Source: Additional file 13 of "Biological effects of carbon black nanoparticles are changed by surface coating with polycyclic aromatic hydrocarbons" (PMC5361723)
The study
The authors compare uncoated carbon black nanoparticles (Printex 90, P90), P90 coated with polycyclic aromatic hydrocarbons, and acetylene soot, in cell lines, inhaling rats and explanted mouse airways. In the explants they examine ciliary beating, particle transport, mucus and cell death.

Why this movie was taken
It belongs to the explanted trachea experiments. A trachea from a female Balb/c mouse (8 to 12 weeks) was kept for 24 h in medium with 10 µg/ml uncoated P90, then pinned with the epithelium facing upwards in HEPES-Ringer solution at 30 °C and filmed through a water-immersion objective (40× or 20×; which one is not stated). Greyscale transmitted-light-type image, no fluorescent marker described; carbon black itself is black. One panel inside a black border, no labels, clock or scale bar. Recorded at 100 Hz, 1000 images, 640 × 480 pixels; the file has about 252 distinct frames, so the real time per frame is uncertain.

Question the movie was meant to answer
After 24 h with P90, what particle material, if any, is seen at the epithelial surface, where is it, and how do it and the cilia move?

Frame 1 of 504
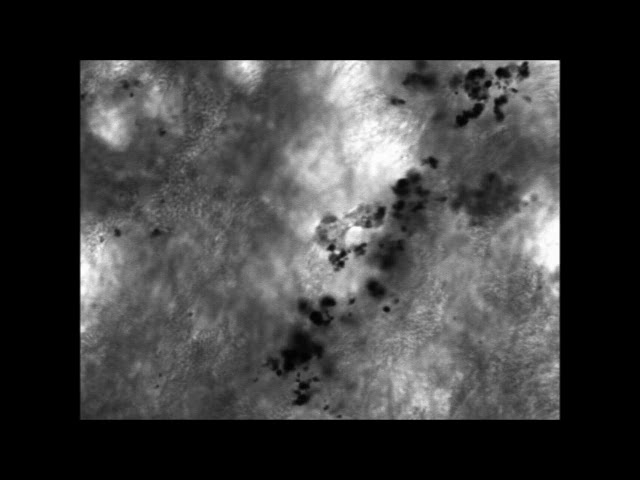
The mouse tracheal epithelium clears itself with ciliated cells, whose cilia beat in a thin fluid layer and push mucus, with whatever it has trapped, along the airway; secretory cells between them supply mucus components. In the living animal this flow runs toward the larynx. The experiment asks whether 24 h with P90 leaves carbon on this surface, and whether the cilia can still beat and carry it away.

Carbon has remained at or near the epithelium as agglomerates, far larger than the primary nanoparticles, which are too small to resolve here. Black, lobed clumps form a broken diagonal band, with another group nearby and only scattered specks elsewhere. Some clumps are sharp and others blurred, so the material lies at several heights. Mucus strands could hold it in such a band, but a fold in the tissue or adhesion to cells would also fit, and mucus itself is not distinguishable here. In the middle of the band, a granular cluster surrounds a clear, rounded body, possibly a shed or damaged cell carrying carbon, or a vesicle or bubble.

The finely stippled and streaked areas between the clumps probably are ciliated cell surfaces. One frame cannot show whether these cilia beat or whether the carbon moves.

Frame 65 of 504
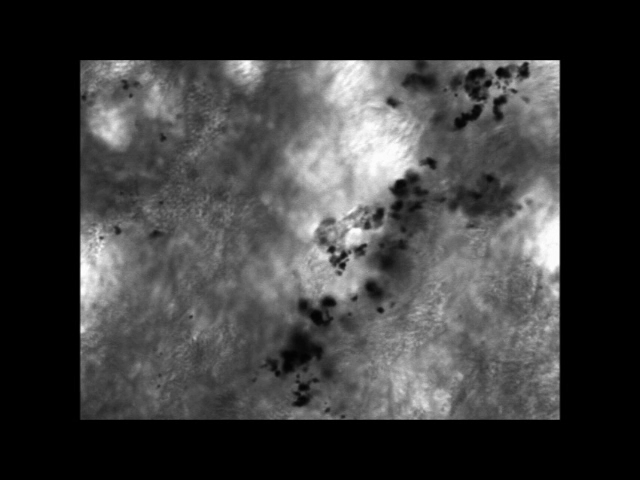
The carbon is staying on the epithelium while beating cilia, probably, carry it back and forth in place. The upper band clumps swing out toward the blurred patch and back about 15 times in this interval and the granular cluster about 11 times, each swing covering nearly the same distance and ending near where it began. So regular a rhythm with so fixed a reach points to ciliary strokes rather than occasional tugs. A bead stuck to the tip of a mouse tracheal cilium follows its stroke out and back (PMC6197291), so the clumps may be attached to cilia; mucus lying on the cilia could also transmit the motion.

The band and the cluster's near edge move largely in step. The cluster's lower clumps and the small round particle beside the lower band keep other rhythms, so the cluster bends, and more than one group of cilia is probably acting. The lowest clumps barely move, one isolated speck stays fixed and a distant trio sways, so the whole explant is not shaking.

Fine streaks beside the band also change rhythmically. The file undersamples the beat, so neither true frequency nor the order of pieces within a swing can be read. In freshly excised mouse tracheas free beads travel at about 40 µm/s (PMC2654158); none of this carbon travels like that.

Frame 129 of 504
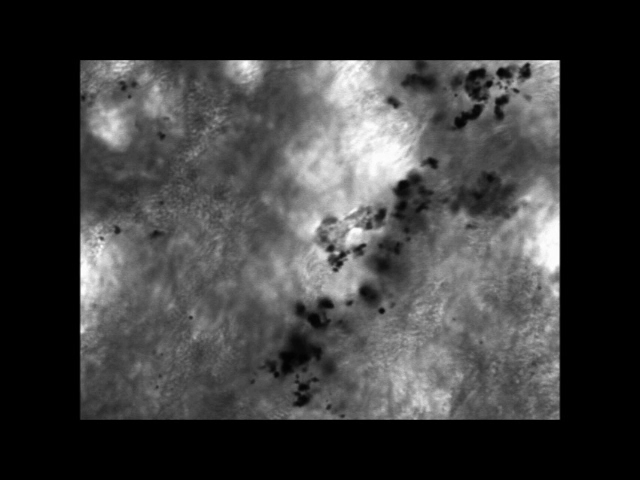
The cilia, probably, keep the carbon swinging in place: the upper band completes about 16 more out-and-back swings and the granular cluster about 12, with no loss of reach and almost no change in average position. No clump is cleared. The band does not move as one stiff piece. Its upper clumps swing together with the cluster's near edge, but the large clump lower down and the small round particle keep time with neither, so at one moment they move with the upper band and at another against it. Groups of cilia beating at different local rhythms under carbon that is attached to them, or lying in a soft film over them, would do this.

The cluster's lower clumps swing farther than its upper part and on a different rhythm, so its pieces are linked but flexibly. Its clear body and the round particle vary in sharpness, probably from bobbing in depth. One isolated speck away from the band stays fixed while the distant trio sways, which argues against shaking of the whole explant. The ciliary streaks keep rearranging nearby, so beating persists without net transport here.

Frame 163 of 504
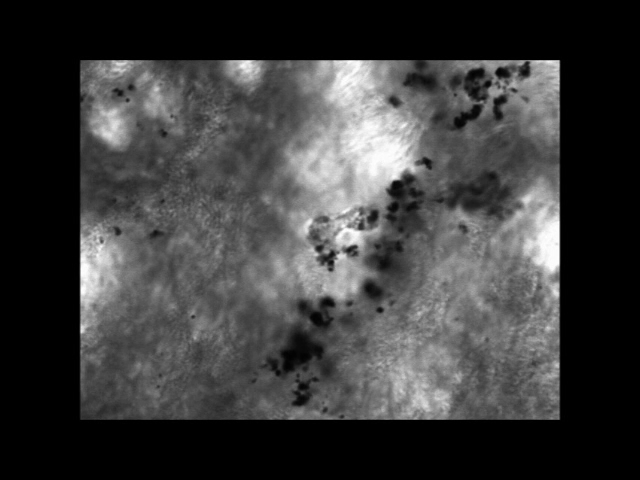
Among carbon that otherwise swings in place, one part of the surface now changes lastingly. The blurred patch beside the upper band rearranges and shifts toward the band about halfway through the interval, and a small dark particle that had lain against its lower edge comes away from it, darkens into clearer focus and moves toward the band by nearly the width of one band swing. It stays there beside fine parallel, changing streaks, probably cilia. Local ciliary force on a piece whose hold has loosened would explain this, although settling or tilting of the patch would also fit. It is a small local displacement, not clearance.

The rest keeps its rhythm. The upper band swings out and back about eight times and the granular cluster about five, so their gap repeatedly widens and narrows as the two rhythms run past each other. A difference in ciliary beat beneath them explains this without a slack link between them.

The dense group beyond the upper end of the band barely moves, so attachment or local ciliary force probably differs across the surface. The distant trio sways while a neighbouring speck stays fixed. The cluster's clear body varies in outline, perhaps from tilting or bobbing in depth; its identity remains open.

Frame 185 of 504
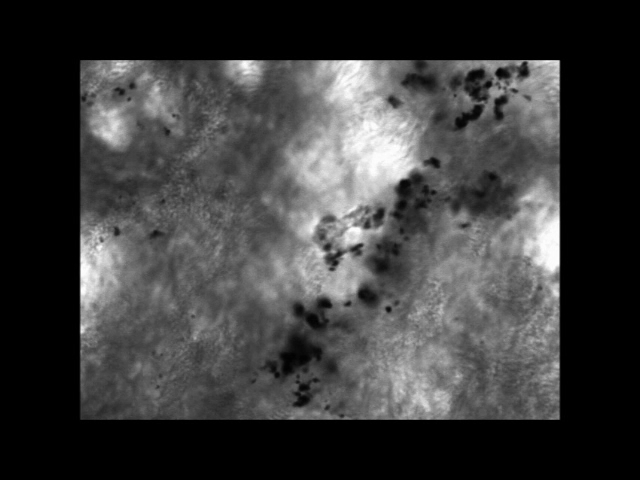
The cilia, probably, drive different pieces of carbon at different local rhythms, and nothing is cleared. The upper band swings out and back about six times and the granular cluster about four. The band's small side pieces travel roughly half as far again as the band itself and spread and close with each swing, so this part of the band probably tilts or flexes as well as slides, as carbon standing taller on the cilia might. The large lower clump and the small round particle keep time with neither, while the lowest clumps stay nearly still.

The small particle below the blurred patch, having moved away from the patch edge, now stays in one place but changes between upright, oblique and nearly horizontal from one file frame to the next. It lies beside fine parallel streaks, probably cilia, whose strokes could pivot a particle held at one point. Turning in a local eddy is also possible, but repeated return to the same few orientations fits being pushed to and fro better than steady spinning. Ciliary activity therefore seems to persist here, though the file samples it too coarsely for a rotation or beat rate.

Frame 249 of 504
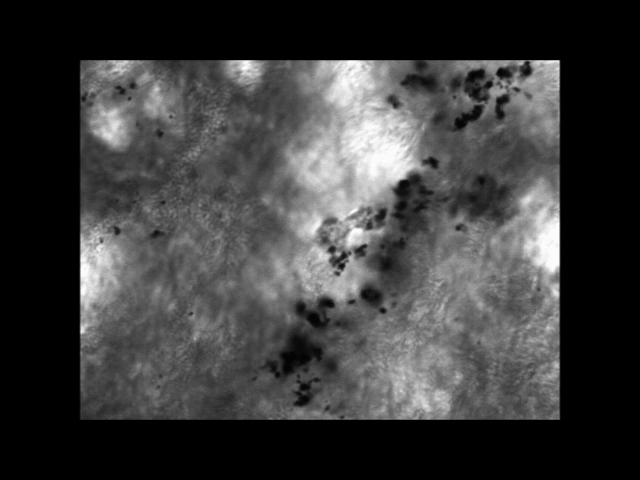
The epithelium still holds the carbon in place while the cilia, probably, swing it, and the granular cluster shows how deformable it is. The upper band makes about 16 out-and-back swings and the cluster about 12. In each of its swings, the cluster's lower dark clumps travel farther than the part nearest the band and on a rhythm of their own, so the gap around the clear body opens and closes again and again. The interval ends with both parts near their outward limit. Its parts are linked flexibly, as mucus or soft cell debris would allow, although tilting could exaggerate the change. The upper part moves partly with the band's rhythm and partly with that of the lower clumps, so it is probably pulled by both.

The small round particle swings out from its large neighbour and returns repeatedly, so its displacement is fully reversible. The particle beside the streaks below the blurred patch keeps tipping, and rarely holds one orientation for more than two successive file frames. That favours a held particle nudged by the adjacent cilia over one spinning steadily in an eddy. The lowest dense clumps remain anchored, with no clearance.

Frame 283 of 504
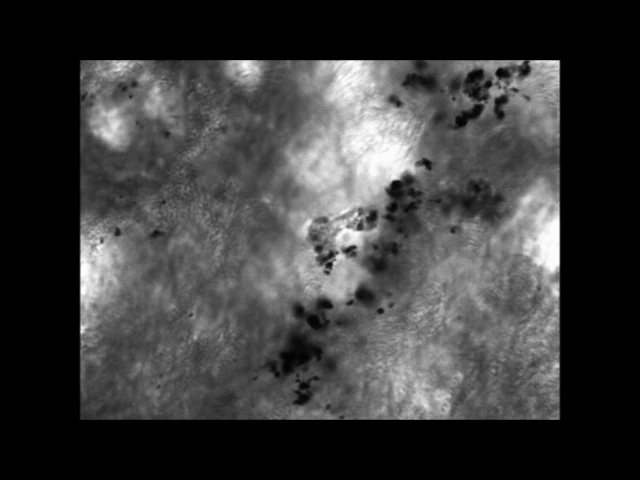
The carbon keeps its ciliary rhythm without being cleared: the upper band swings out and back about eight times and the granular cluster about seven, both ending near the inward limit of their swing, with the clear body rounded again. The cluster regains its shape after each bend, so its link is soft and reversible, such as mucus or cell debris, but the return comes with the beat and could equally be the cilia carrying it back.

The blurred patch changes more lastingly. Late in the interval it shifts toward the band and its lobes become distinct, while the dense group's sharpness changes little, so this carbon probably rolls or tilts locally and moves closer to focus. The pivoting particle ends slightly nearer the band too. Both changes go the same way as the earlier shift of the patch, so weakly held carbon on this stretch may be creeping under ciliary pushing.

The large lower clump makes only short, irregular movements, and the lowest clumps and dense group stay anchored. The pivoting particle keeps tipping beside comb-like, changing streaks, consistent with persistent ciliary beating.

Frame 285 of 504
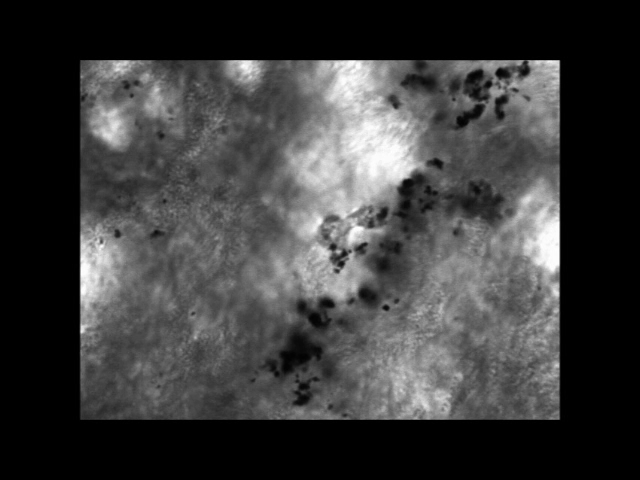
The carbon makes one outward swing of its continuing rhythm and is still held. From the inward position, the granular cluster's lower clumps and the small round particle are displaced first. By the next sample the upper band and the cluster's upper part have jumped toward the blurred patch by about the same distance, and the band's side pieces farther still. The cluster is smeared along its direction of travel while the band beside it stays crisp, so the two reach their fastest movement at different moments.

The shift is largest in the cluster and upper band, smaller in the large lower clump and nearly nil in the lowest clumps. This fits carbon carried by beating cilia along part of its length and attached to still or out-of-reach surface at the other end; a compliant mucus strand anchored there would look similar. The apparent order does not show which piece pulls which, because each step between samples covers a large part of a beat.

A distant speck shifts the opposite way and the dense group stays almost fixed, so the explant did not simply slide.

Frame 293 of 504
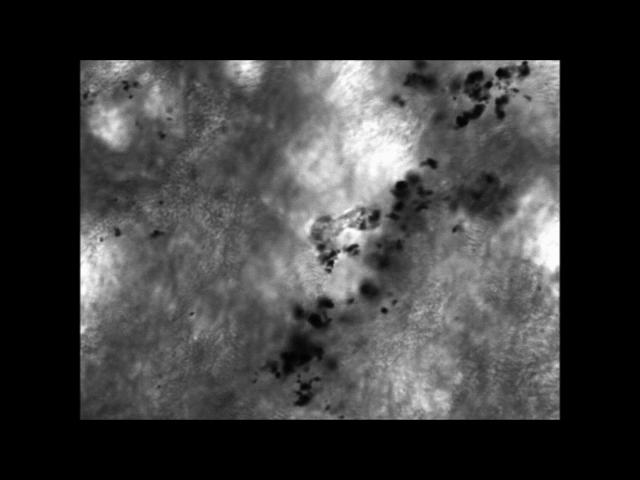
The upper band completes two swings toward the blurred patch and back in these few samples, as it has throughout, so this is a beat rather than a slow rocking. After the previous outward position, it falls back fully, jumps out by nearly the same distance, falls back again and is partly out at the end. The granular cluster returns, goes out and returns as well, but its lower clumps reach their outermost position after the band has already fallen back, and they are inward when the band is next out. The gap therefore opens and closes because the two keep different rhythms, probably set by different groups of cilia. Attachment to those cilia, or mucus on them, would return each piece near its starting place.

The small round particle goes out on a third schedule, and the lower end does not consistently lead, so no single pull is passing along the carbon.

The blurred patch loses its lobes and shifts back away from the band, probably bobbing or tilting. Comb-like streaks keep changing beside the pivoting particle, while the lowest clumps and dense group stay almost in place.

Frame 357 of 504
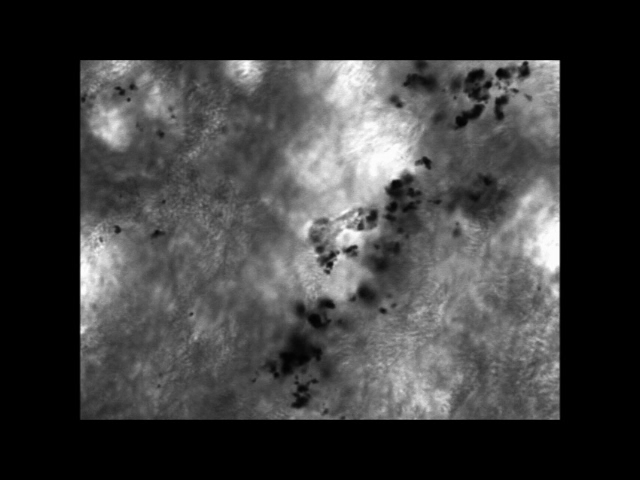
The cilia, probably, keep driving the carbon back and forth with undiminished reach, so nothing is cleared and nothing comes to rest. The upper band swings toward the blurred patch and returns about 18 times and the granular cluster about 13 times, the cluster moving nearly as far as the band. Their gap widens and narrows as the rhythms drift in and out of step, and the interval happens to end with both near the inward limit. The band's side pieces spread and close on every swing, so the band tilts or flexes as well as sliding.

The large lower clump wavers about an unchanged position, while the small round particle swings out and back repeatedly on its own rhythm, again suggesting uneven local pushes rather than one common pull.

The elongated speck between the upper band and the blurred patch moves out and back with the band's side pieces, so it is probably attached to the same moving surface. A mucus strand could link it to them, but no strand is visible. The pivoting particle alternates between upright and tipped beside changing ciliary streaks, so beating probably continues. The dense group stays almost fixed while the distant trio sways.

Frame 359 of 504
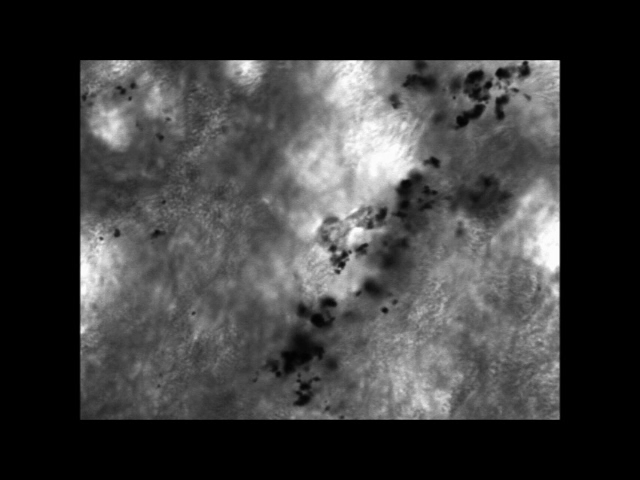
The carbon makes another quick swing toward the blurred patch in which its parts happen to coincide, and it is still held rather than cleared. The granular cluster and upper band move a little at first and then make most of their shift together, with their gap nearly unchanged; the small round particle is displaced earlier and is partly back by the end. Midway the cluster and the band's side pieces are smeared along their travel while the round particle stays sharp, so they were moving fast during the exposure.

Such a joint swing needs no special pull through mucus. The band and cluster keep different rhythms, so every few beats their outward strokes fall together. Which piece leads cannot be told from so few samples of each beat.

The large lower clump moves out and toward the upper band. The lowest clumps shift only slightly, so they are firmly held but not rigid. Some distant specks stay put, which argues against sliding of the whole explant. The pivoting particle blurs and ends upright beside changing streaks, consistent with continued ciliary beating.

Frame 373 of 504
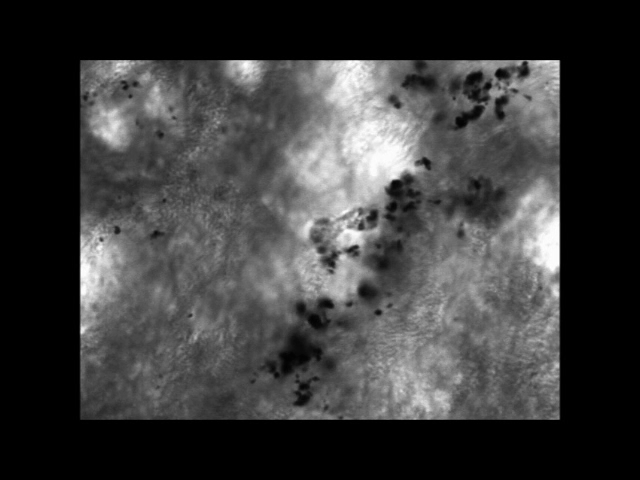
The carbon returns from its joint swing and its parts then fall out of step, though both keep swinging and nothing is cleared. After the return, the upper band goes out toward the blurred patch and back three times. The granular cluster's lower clumps go out only twice, each time reaching farthest just after a band swing, and by the end they are nearly back together with the band. Their gap widens and closes because the rhythms differ, probably through different groups of cilia beneath them. Each piece returns to almost the same place, as carbon carried by ciliary strokes would; elastic mucus could help to return it, but is not needed to explain a regular return.

The small round particle also swings out and back, on its own timing. The lowest clumps and dense group stay anchored while the distant trio shifts, again favouring local forces over explant movement.

The blurred patch regains its lobes at the end, probably by bobbing or tilting. The pivoting particle changes between upright, oblique and nearly horizontal in successive samples beside changing streaks, so the cilia there probably push it throughout.

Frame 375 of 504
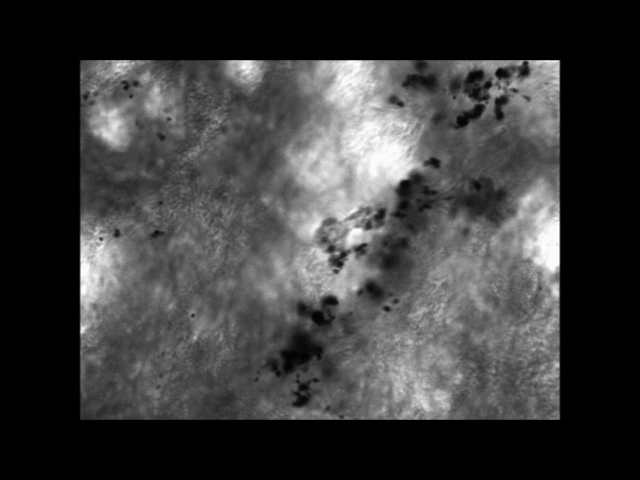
The upper band and granular cluster swing out toward the blurred patch together again, and the carbon still is not released. The cluster completes its shift almost at once, together with most of the small round particle's movement and about half of the upper band's; the band is smeared along its travel, so it was moving fast. The band's side pieces and the elongated speck beyond them then reach farther than the rest, as they do in every swing, so the carbon flexes on that side. The large lower clump ends shifted the same way.

Here the cluster is out first, whereas at other outward swings the band has been. That shifting order is what two ciliary rhythms running past each other would give, and it argues against one strand always pulled from the same end.

Comb-like streaks flare beside the pivoting particle as it shifts toward the band and then swings back and blurs. Its closeness to these streaks suggests local ciliary force. Some distant specks shift the opposite way, while the lowest clumps and dense group hold, so the explant did not slide.

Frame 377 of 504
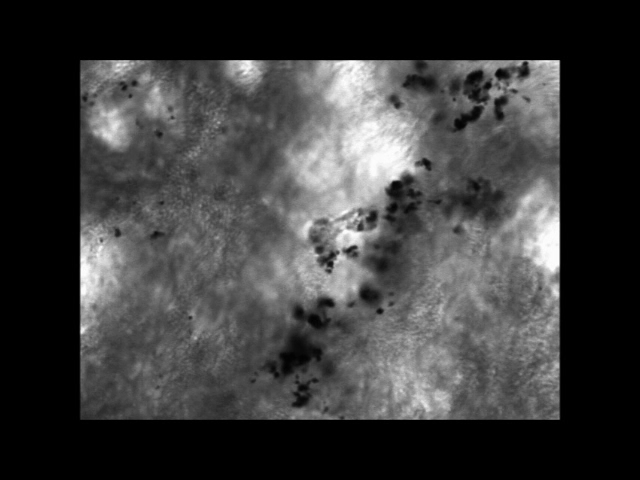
The upper band, granular cluster and small round particle return together from the outward swing, completing one beat without anything being released. Most of the return comes in one step, and the band's side pieces and elongated speck travel farthest, closing up against the band. The gap between cluster and band hardly changes, so for this beat their strokes coincide.

The return could be the cilia carrying attached carbon back on the other half of their stroke, or stretched mucus recoiling. A return that recurs on each beat and stops at nearly the same place fits the first well. The samples are too coarse to judge whether it slows as relaxing mucus would. The large lower clump returns only partly, and the lowest clumps stay put.

The pivoting particle jumps toward the band, darkens upright, then tips and swings partly back, while comb-like streaks stand out beside it. Beating cilia therefore probably still push it. Some distant specks shift slightly and others stay fixed, again arguing against explant sliding.

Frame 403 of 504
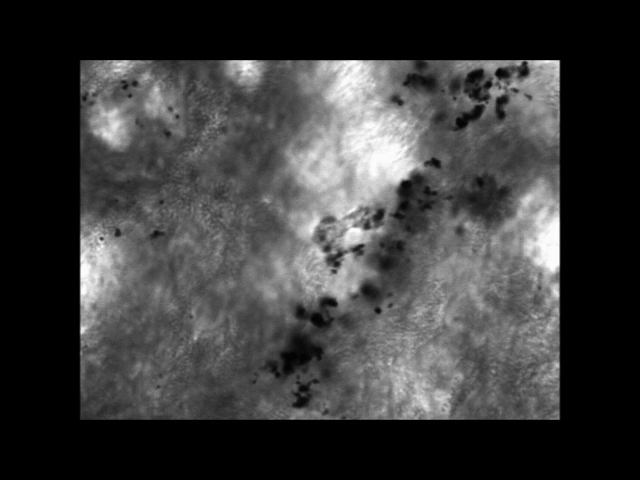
The two main pieces of carbon keep swinging at different rhythms, and the epithelium still clears none of it. The upper band goes out toward the blurred patch and back at nearly even intervals, seven times by the end, when it is caught again at its outward limit with its side pieces farthest out. The granular cluster makes about five swings of similar size, so it is sometimes out with the band and sometimes inward when the band is out, and their gap alternately narrows and widens. Different ciliary beat beneath each piece explains this without needing slack in a link between them, although mucus may still join them.

The small round particle swings out and back on a slower apparent rhythm and without setting the band's timing. It too is probably driven by local beating.

The lowest clumps shift only slightly. The distant trio sways while another speck stays fixed, again a local movement. The pivoting particle stays in place and keeps tipping beside changing ciliary streaks, so beating probably persists.

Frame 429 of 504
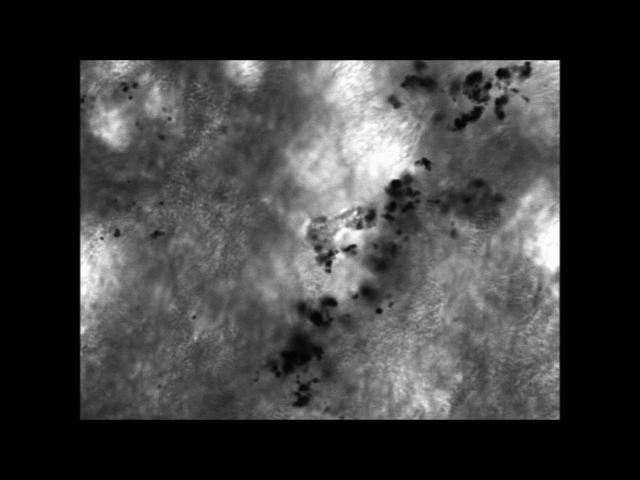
The band and cluster go on swinging in and out of step, held on the surface rather than cleared. The upper band goes out toward the blurred patch and back six more times before ending inward, its side pieces always travelling farthest. The granular cluster makes four swings in the same time, sometimes coinciding with a band swing and sometimes staying inward while the band is out. The cluster therefore is not simply trailing the band: it has its own drive, most likely a different group of ciliated cells. Its part nearest the band moves more with the band than its lower clumps do, so some soft coupling, perhaps mucus, probably joins them as well.

The small round particle and its tiny companion swing out and return together, so one patch of cilia, a shared flow or a strand may move both. The pivoting particle keeps tipping beside changing, comb-like streaks, consistent with continued beating. The lowest clumps hold, and some distant specks shift while others stay fixed, so this is not explant sliding.

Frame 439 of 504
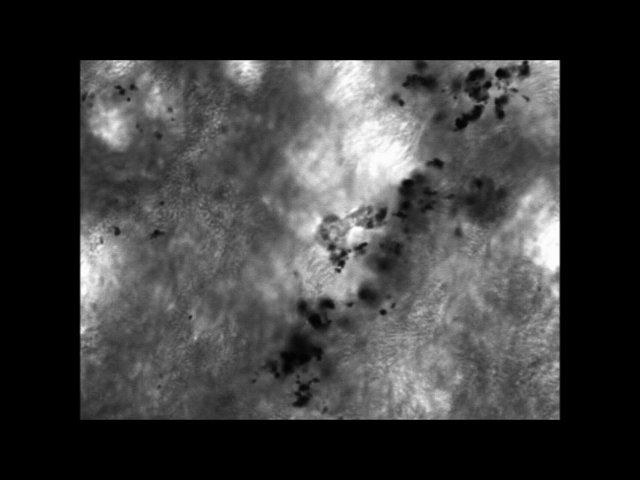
The carbon makes three more outward swings and is not cleared. In each, the upper band moves toward the blurred patch and its side pieces reach about the same distance, so none is a failed attempt. What differs is the granular cluster. Its lower clumps go out just after the first band swing and fall back during the second, and only at the last do band and cluster reach their outward limits together, leaving their gap almost unchanged. The joint swing therefore probably marks two local ciliary rhythms falling into step rather than a slack link tightening under a bigger push.

The small round particle and its companion go out and return on their own timing and join the last swing only weakly. The large lower clump wavers and the lowest clumps hold, so restraint is strongest, or ciliary push weakest, at that end. Fine oblique streaks, probably cilia, stand out beneath the cluster as it moves, and the comb beside the pivoting particle keeps changing. The distant trio shifts the opposite way while a neighbour stays fixed, so the explant did not slide.

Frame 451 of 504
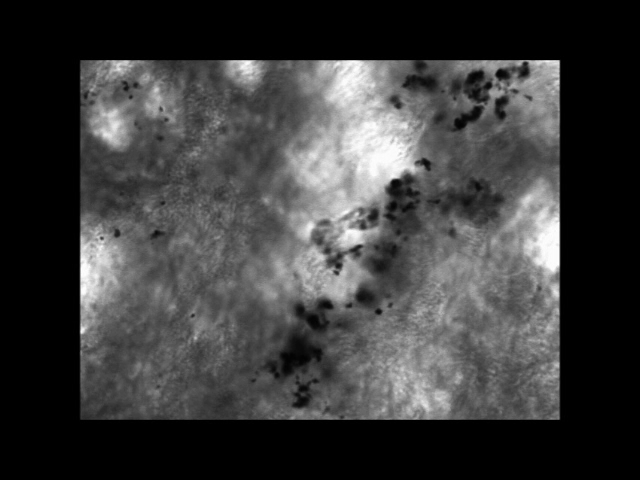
The band and cluster leave their joint outward position together and then fall out of step again; nothing is cleared. The upper band goes out twice more and returns, its side pieces smeared the first time and so moving fast, and it ends inward. The granular cluster's lower clumps also go out twice but later, and at the end they are near their outward limit while the band is inward. The cluster's upper part moves only about half as far here, so the cluster bends and its clear body is drawn from round to elongated. Its upper part is probably pulled both by the cilia moving the band and by those moving the lower clumps, across deformable mucus or cell debris.

The small round particle swings on a third schedule. Comb-like streaks become distinct beside the pivoting particle as it shifts toward the band, consistent with continued beating. The lowest clumps and dense group hold, while the distant trio shifts opposite to the band's return, so the explant did not slide.

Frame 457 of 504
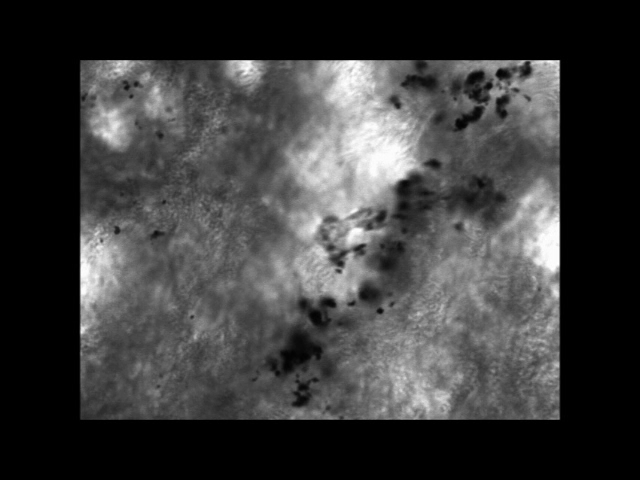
The band and cluster are in step for one full swing and the start of the next, still held rather than cleared. The upper band and granular cluster jump toward the blurred patch together, stay out for a second sample, return, pause near their start, and jump out again by nearly the same distance; the large lower clump also shifts outward at the first jump. The band's side pieces smear during both jumps, so they were moving fast. Such similar end points are what carbon riding on cilia should show, because the stroke sets the reach; an elastic mucus hold would be another way to limit it.

The cluster's lower clumps move slightly out of step with its upper part, bending it again. The small round particle reaches its outermost point only when the band is back, so even neighbouring carbon is not driven in step.

While the band is inward, the pivoting particle jumps away from it, upright, and returns beside changing comb-like streaks. This supports local ciliary pushing on a timing different from the band's. The lowest clumps and dense group stay essentially anchored.

